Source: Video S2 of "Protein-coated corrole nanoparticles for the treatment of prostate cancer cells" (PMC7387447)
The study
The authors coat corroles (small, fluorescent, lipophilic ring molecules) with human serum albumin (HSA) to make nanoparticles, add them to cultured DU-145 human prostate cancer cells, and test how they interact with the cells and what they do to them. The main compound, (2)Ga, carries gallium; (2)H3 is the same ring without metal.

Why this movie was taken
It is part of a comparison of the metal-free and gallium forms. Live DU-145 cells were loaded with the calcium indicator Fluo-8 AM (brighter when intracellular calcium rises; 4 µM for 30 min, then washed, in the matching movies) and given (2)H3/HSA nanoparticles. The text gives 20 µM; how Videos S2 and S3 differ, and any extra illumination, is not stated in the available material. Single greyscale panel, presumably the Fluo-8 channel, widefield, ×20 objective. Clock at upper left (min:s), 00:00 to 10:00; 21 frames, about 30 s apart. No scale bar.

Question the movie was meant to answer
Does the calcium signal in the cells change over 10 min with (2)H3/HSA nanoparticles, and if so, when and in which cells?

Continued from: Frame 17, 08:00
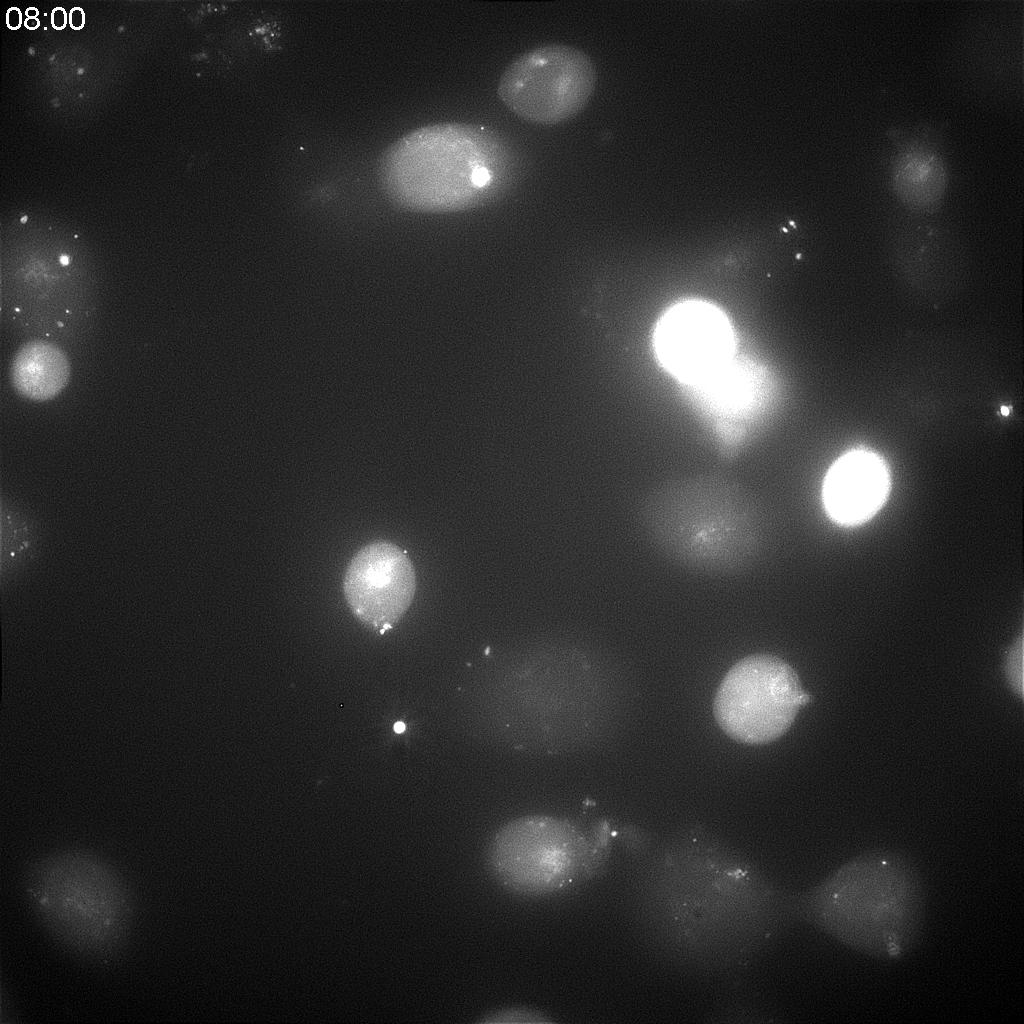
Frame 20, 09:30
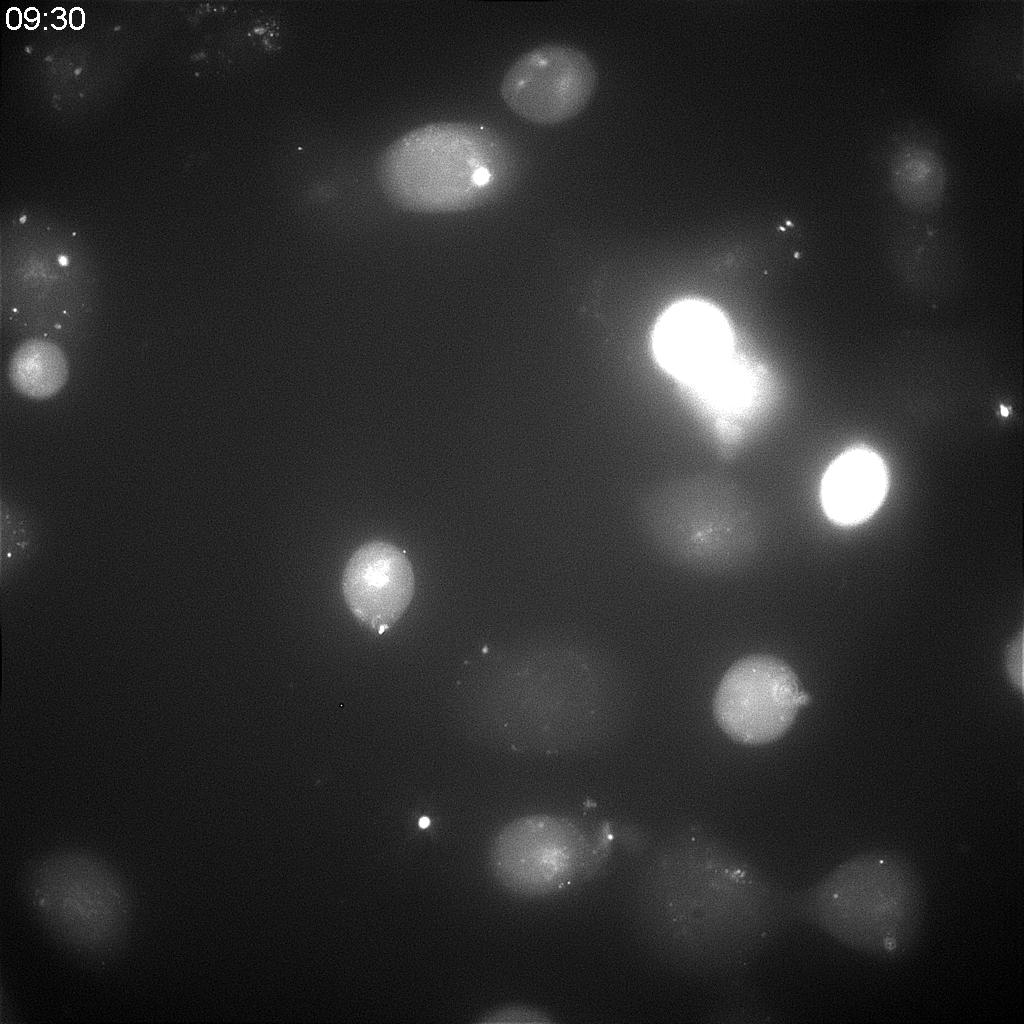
The DU-145 cells show no calcium rise at nine and a half minutes, near the end of the recording. Every unsaturated cell keeps fading, now to about two-thirds of the starting signal, without steps. Calcium clearance has therefore probably withstood this exposure, though the fully saturated cells remain uninformative, slow dye loss is likely, and later effects, such as those following endocytosis, could still come.

The compact cell with the tapered end, beside the oval cell holding a bright inclusion, draws that end in further at the same slow pace. Its Fluo-8 signal again does not rise, so slow cortical tension or loosening adhesion fits better than a calcium-triggered contraction. The other rounded cell keeps its protrusion essentially unchanged, further evidence against a cycling bleb.

Near the two joined spread cells, the oval puncta-rich cell grows rounder, and the bright punctum beside its lateral process closes the remaining gap and lies against it from about 08:30–09:00. A shortening process reeling in an attached body could do this, but attachment is not shown.

The suspended bright body drifts toward that same oval cell, slowing steadily, but does not reach it, and the cell does not brighten.

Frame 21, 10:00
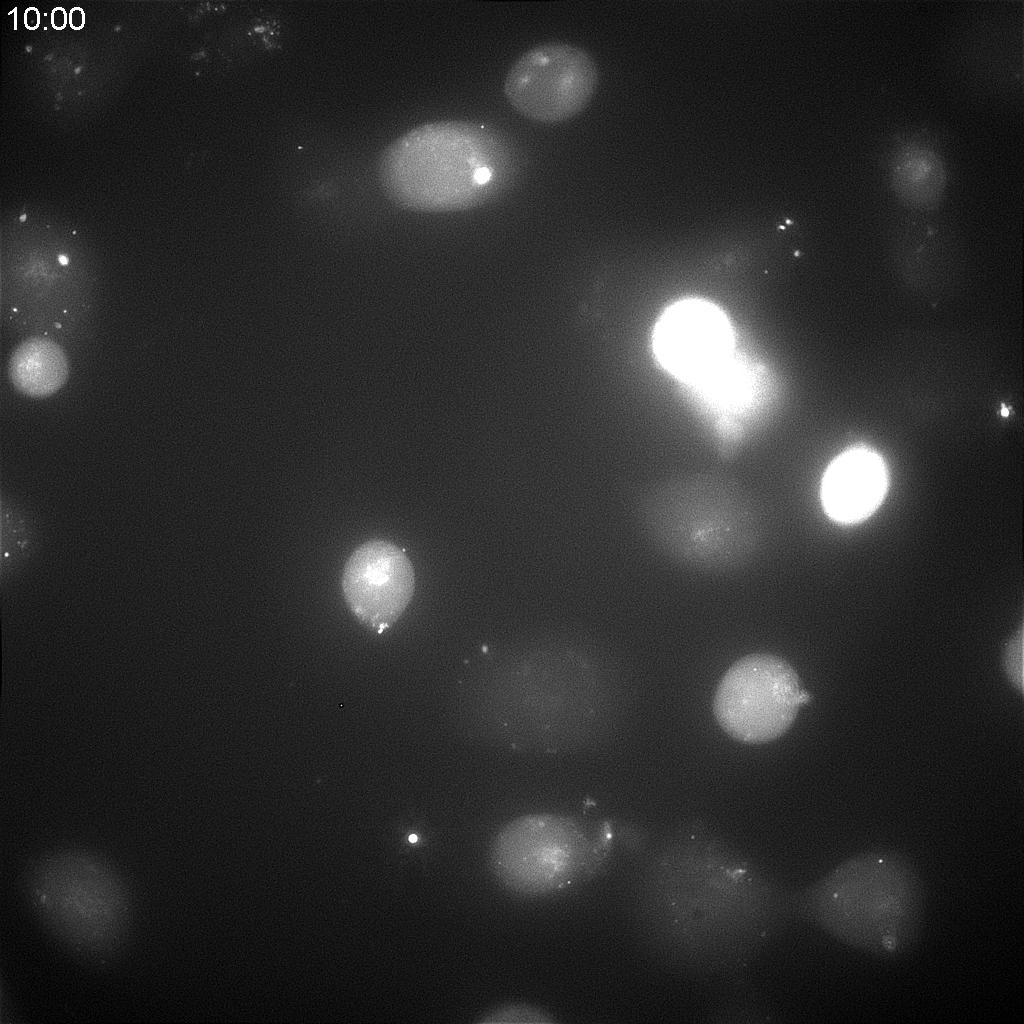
The DU-145 cells finish the ten minutes without a visible calcium rise. Each measured unsaturated cell ends dimmer than it began, typically by a fifth as seen and a third after subtracting the brightening medium. The simplest reading is that calcium clearance withstands metal-free corrole/HSA in this field, while dye bleaches or leaks out. The assay can report a rise: in the companion movie with 20 µM gallium corrole, most cells brighten strongly from about two minutes. Cells given albumin alone mostly fade, so the particles need not cause this fading. Brief spikes, the saturated cells, a small rise masked by fading and later effects remain untested.

The rounded cell with puncta at its pole now shows them as a looser group, while the cell outline stays the same; focus or small vesicle movements could explain this. The protrusion on the other rounded cell persists, and the compact cell's tapered end continues its slow withdrawal.

The bright body now veers away from the nearby puncta-bearing cell, so its earlier approach was probably passive drift rather than attraction or capture.

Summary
DU-145 cells keep cytosolic calcium low with pumps in the plasma membrane and ER, and trapped Fluo-8 brightens if influx or store release outpaces them. At 00:00 the cells already differ: spread cells are dim, while compact cells are brighter and some are saturated, from higher calcium, more dye or greater thickness. No unsaturated cell then shows a sustained rise or sudden dye loss. Instead every measured one fades steadily from the first minutes, by about a fifth as seen and a third after subtracting the medium, and puncta fade too. The cell-free medium brightens by about 60% between 00:30 and 10:00. Slow dye efflux would explain both, since exported Fluo-8 binds external calcium [PMC4078004]; bleaching plus particle fluorescence is an alternative, and a modest calcium fall is not excluded.

Most cells hold position and shape, but one tapered cell slowly rounds up, steadily after 05:00. A bright suspended body touches or skims a rounded cell between 04:30 and 06:30 and leaves without visible engulfment or a flare. Calcium clearance probably holds, and no gross membrane breach appears, though no frame shows nanoparticle binding or uptake directly.

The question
The movie answers partly. The unsaturated DU-145 cells show no calcium increase over ten minutes, so there is no responding cell or onset time to name. Spread cells, the rounded cell with the protrusion and the large oval cell with the inclusion all dim at 01:30, 05:00, 08:00 and 10:00. Three bright cells also lose saturated area, which argues against a large rise in them; the fully saturated cells cannot be judged.

The companion movies set the limits. With 20 µM gallium corrole most cells brighten strongly from about 02:00, so the assay can report a rise. With albumin alone most cells fade, so fading need not be due to corrole, although there the medium does not brighten. In the other metal-free movie several cells brighten modestly and one teardrop-shaped cell saturates from about 05:00, so absence of a response here does not hold for every field or condition. Spikes between frames and a small rise masked by fading remain possible, no pre-treatment baseline is identifiable, and how the two metal-free movies differ is not stated.

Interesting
1. The tapered cell draws in its pointed end from about 05:00 to 10:00 without a Fluo-8 rise, its long axis shortening by about a tenth over the movie. Loss of adhesion or cortical tension could drive this. I am fairly confident of the shape change, not its cause. Adhesion and myosin reporters, a ROCK inhibitor and albumin-only controls would test it.

2. The oval, puncta-rich cell near the two spread cells rounds up and shifts toward its lateral process, while a bright punctum beyond that process moves in, mostly after 05:30, and lies against it by 09:00. A retracting process or tether could pull them together. I am confident of the motion; whether the punctum is attached is unknown. Membrane labelling with faster confocal imaging would show this.

3. In one of the joined spread cells, a compact bright spot breaks into several puncta between 05:30 and 06:30 and stays divided. Neighbouring puncta stay sharp, so focus is unlikely. Dispersal of an endosome or lysosome cluster, or fragmentation of one organelle, could explain it. I am fairly confident of the splitting, not of the organelle. Z-stacks with a lysosome marker and a separate corrole channel would distinguish these.

